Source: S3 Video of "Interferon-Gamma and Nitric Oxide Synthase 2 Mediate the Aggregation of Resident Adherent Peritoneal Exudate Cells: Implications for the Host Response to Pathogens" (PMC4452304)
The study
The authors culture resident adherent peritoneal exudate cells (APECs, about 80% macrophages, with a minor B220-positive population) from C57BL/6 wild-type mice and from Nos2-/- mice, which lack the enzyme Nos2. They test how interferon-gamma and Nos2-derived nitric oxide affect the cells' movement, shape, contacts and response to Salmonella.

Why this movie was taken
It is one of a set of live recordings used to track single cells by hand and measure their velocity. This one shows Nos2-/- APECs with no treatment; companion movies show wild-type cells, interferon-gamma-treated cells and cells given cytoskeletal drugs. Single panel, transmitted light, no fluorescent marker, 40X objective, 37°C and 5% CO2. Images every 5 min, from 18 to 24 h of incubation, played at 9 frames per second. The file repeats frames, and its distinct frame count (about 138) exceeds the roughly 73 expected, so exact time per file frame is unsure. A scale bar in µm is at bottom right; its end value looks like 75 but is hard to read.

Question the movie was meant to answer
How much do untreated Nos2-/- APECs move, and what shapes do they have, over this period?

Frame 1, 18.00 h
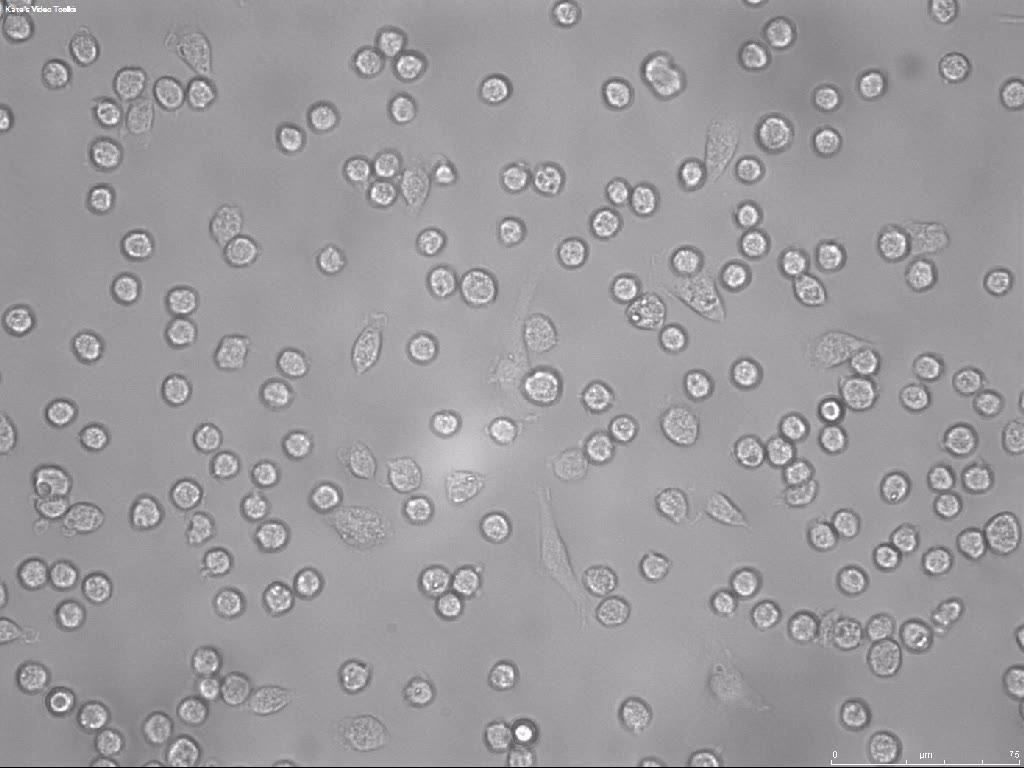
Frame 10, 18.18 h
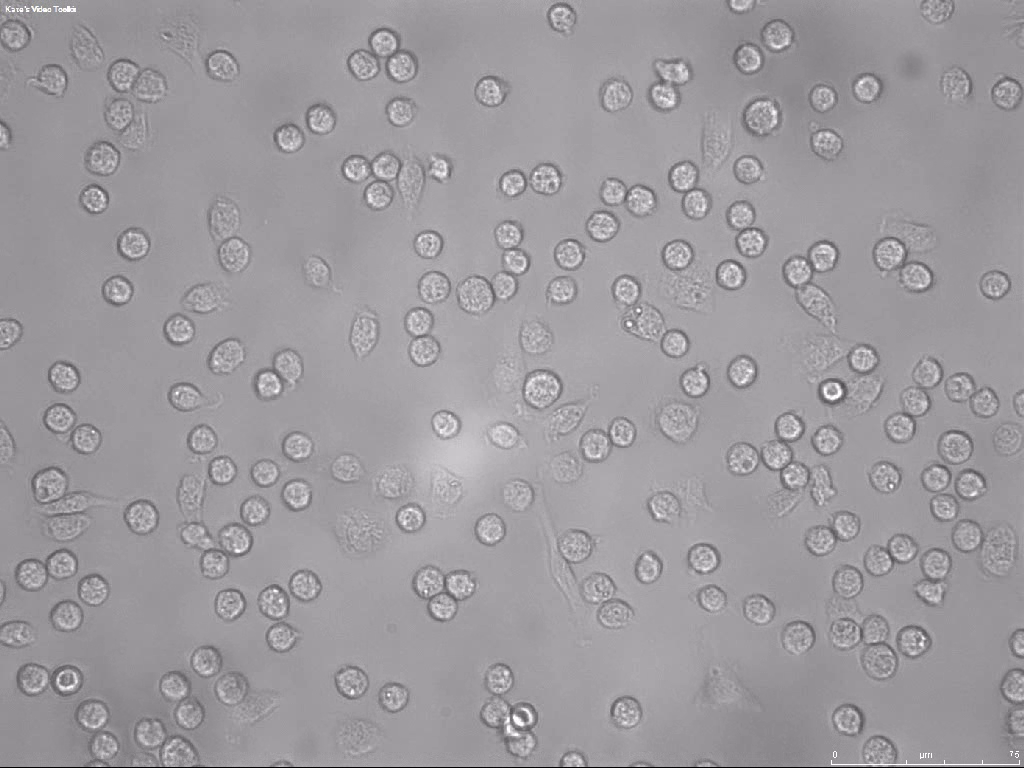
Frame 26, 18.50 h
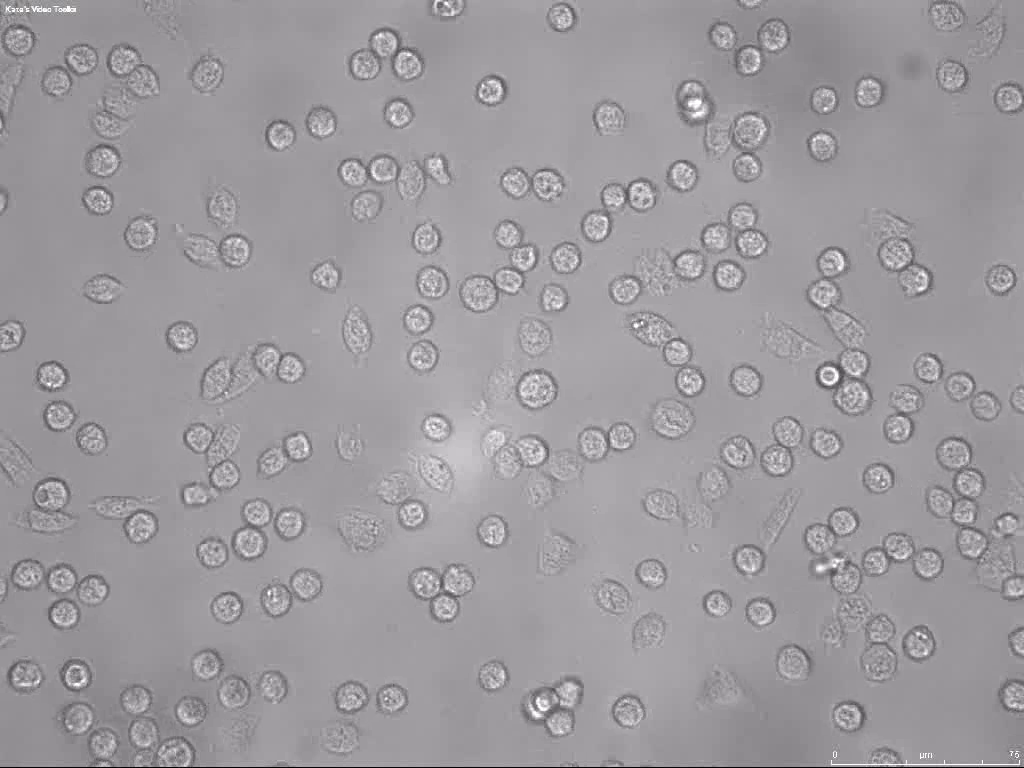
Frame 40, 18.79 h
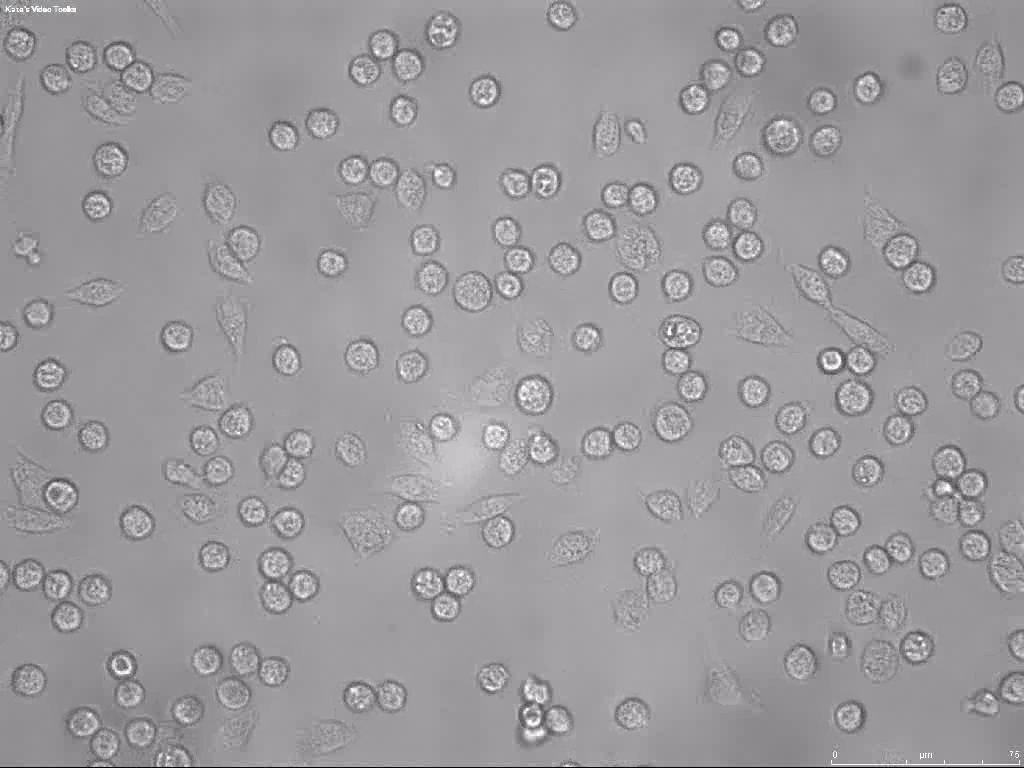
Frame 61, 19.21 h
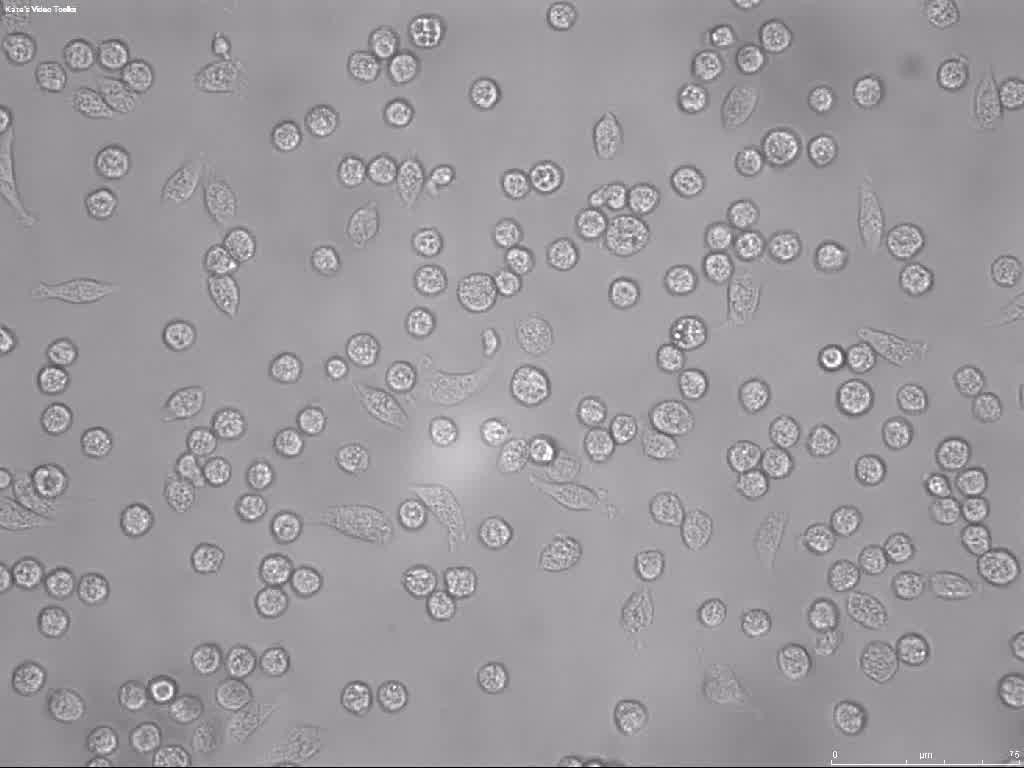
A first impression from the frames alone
A refractile body sits against macrophage-sized cells for about 3 labelled hours, changes appearance, is displaced, and only then seems to be engulfed quickly. Seen: the body stays smooth and dark-rimmed beside neighbours from 18.0 to about 20.6 h, becomes irregular or star-shaped and bright at 20.74 to 20.90 h, then shifts about two cell widths with adjacent cells. It disappears into one cell's outline by 21.42 h. Contact alone therefore did not trigger uptake. Established: efferocytosis depends on eat-me signals such as phosphatidylserine, and uptake after recognition can be rapid. Inference: a late surface change, or a switch in the neighbours, may set the delay. The movement just before uptake may mean the body was tethered and pulled. A defect due to Nos2 loss cannot be inferred from one event.

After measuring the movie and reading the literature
A cell is apparently swallowed after changing shape
In one event, a small bright round cell sat against larger cells for about two to four hours, then became irregular and moved, and was apparently swallowed soon afterwards by a different cell that had only just touched it.

This is one event without a death marker, so what follows is a sequence seen by eye, supported in part by measurement. Death and true internalisation are untested.

A small, smooth, dark-rimmed body lies against larger cells right of centre in untreated Nos2-/- peritoneal cells. The first reader said it waited about three hours, changed, was moved and was then quickly engulfed. The sequence is largely there, but the clock and the eater need correction.

The file holds 107 distinct acquisitions, too many for six hours at five minutes, and the companion S4 movie carries a clock with 2.5 min steps. The smooth phase therefore lasted about 1.9 h if S3 shared that setting, or 3.75 h at the stated interval.

During that phase the body kept its ring appearance (score 0.79-0.89) and lay beside one or more cells, with changing partners. At frames 134-137 it turned knobbly. The score then fell to 0.59-0.77, nearly touching the earlier range at one frame, and a second shape measure separated the phases poorly. The body lengthened and slid between its flanking cells, about 16 µm in one interval, while they moved little. That speaks against pulling by them, but also looks rather active for a corpse. A pale object nearby leaves some doubt about identity.

A third cell took it in. Contact began at frames 159-162 and the body overlapped this cell by 167, yet still bulged out at 178-181 and lay in a single outline only from about 192. A bright inclusion stayed to the end. An overlap elsewhere looked similar but came apart, so enclosure is favoured, not proved.

'Contact alone did not trigger uptake' thus holds for the earlier neighbours in this one event, but does not describe the eater, a newcomer. The simplest account, about 0.55, is that an intact or early-dying cell was ignored until it became irregular, then cleared. Two other smooth bodies, one in S3 and one in wild-type S1, went uneaten. They were chosen for persisting, and the wild-type one often stood alone, so they support this weakly and say nothing about Nos2. A live cell crawling into or onto its host remains a serious rival, at about 0.25.

The paper uses these movies for velocity and tests uptake with beads and bacteria; the images of supplementary Figs D and F could not be seen. Macrophages taking up apoptotic but not viable cells is established. What is left as new is one unlabelled example. I score it low.

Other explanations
1. Live small cell becomes motile and climbs onto or enters another cell (emperipolesis or cell-in-cell), about 0.25. For: elongation and passage through a gap; round inclusion with a crescent, not visibly shrinking. Against: knobbly outline beforehand; no exit by the end.
2. Lasting overlap in depth without internalisation, about 0.15. For: transmitted light only; bulging at 178-181; other overlapping cells look equally bright and irregular at frames 25-37. Against: that overlap resolves by frame 45, this one never does.
3. Mix-up with the pale object at frame 150, about 0.1, overlapping the others. For: two objects at 150, one at 153; tracker lost the body. Against: a bright body remains visible nearby in each acquisition to 164, though weak at 159.
4. A flanking cell switches state and engulfs it: under 0.05, because by eye a third cell took it in.
5. Tethered and pulled by the flankers: not supported, since they moved little. Being carried by the pale object is not excluded.
6. Nos2-specific delay: cannot be tested; no wild-type uptake delay was measured.

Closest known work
Nearest, opened: PMC6396166. Mouse bone-marrow macrophages take up apoptotic and necrotic thymocytes via phosphatidylserine, and viable thymocytes are not taken up; includes live movies. Same: the dying are eaten, the intact are not. Differs: added, dyed targets. Left as new: only an unlabelled record of one naturally arising body followed through contact, shape change and apparent uptake by a newcomer.
PMC7612538, opened: live reporter of apoptosis and clearance in fly embryos; macrophages differ in corpse burden. Differs: fly, in vivo, markers.
Abstract only: PMC9947010 (calreticulin clusters into blebs in apoptosis); PMC4669813 (Mer in tethering and uptake); PMC2276094 (thymic epithelial cells bind thymocytes, with emperipolesis; relevant to rival 1).

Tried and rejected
Ring-template counts across movies: not comparable because focus differs (1080 hits in S1, 0 in S2). Tracking lost body 1 after frame 148 and body 2 before about frame 117; body 2's earlier course rests on viewed frames. A second S1 body was lost after about frame 139, fate unknown. Eater area before and after: failed. Ring unevenness: separated the phases poorly. S4 acquisition count of 113 was an overcount; its clock was used instead. Withdrawn on checking: my statement that the wild-type body removes any reason to suspect Nos2 loss; one persisting body cannot show that.

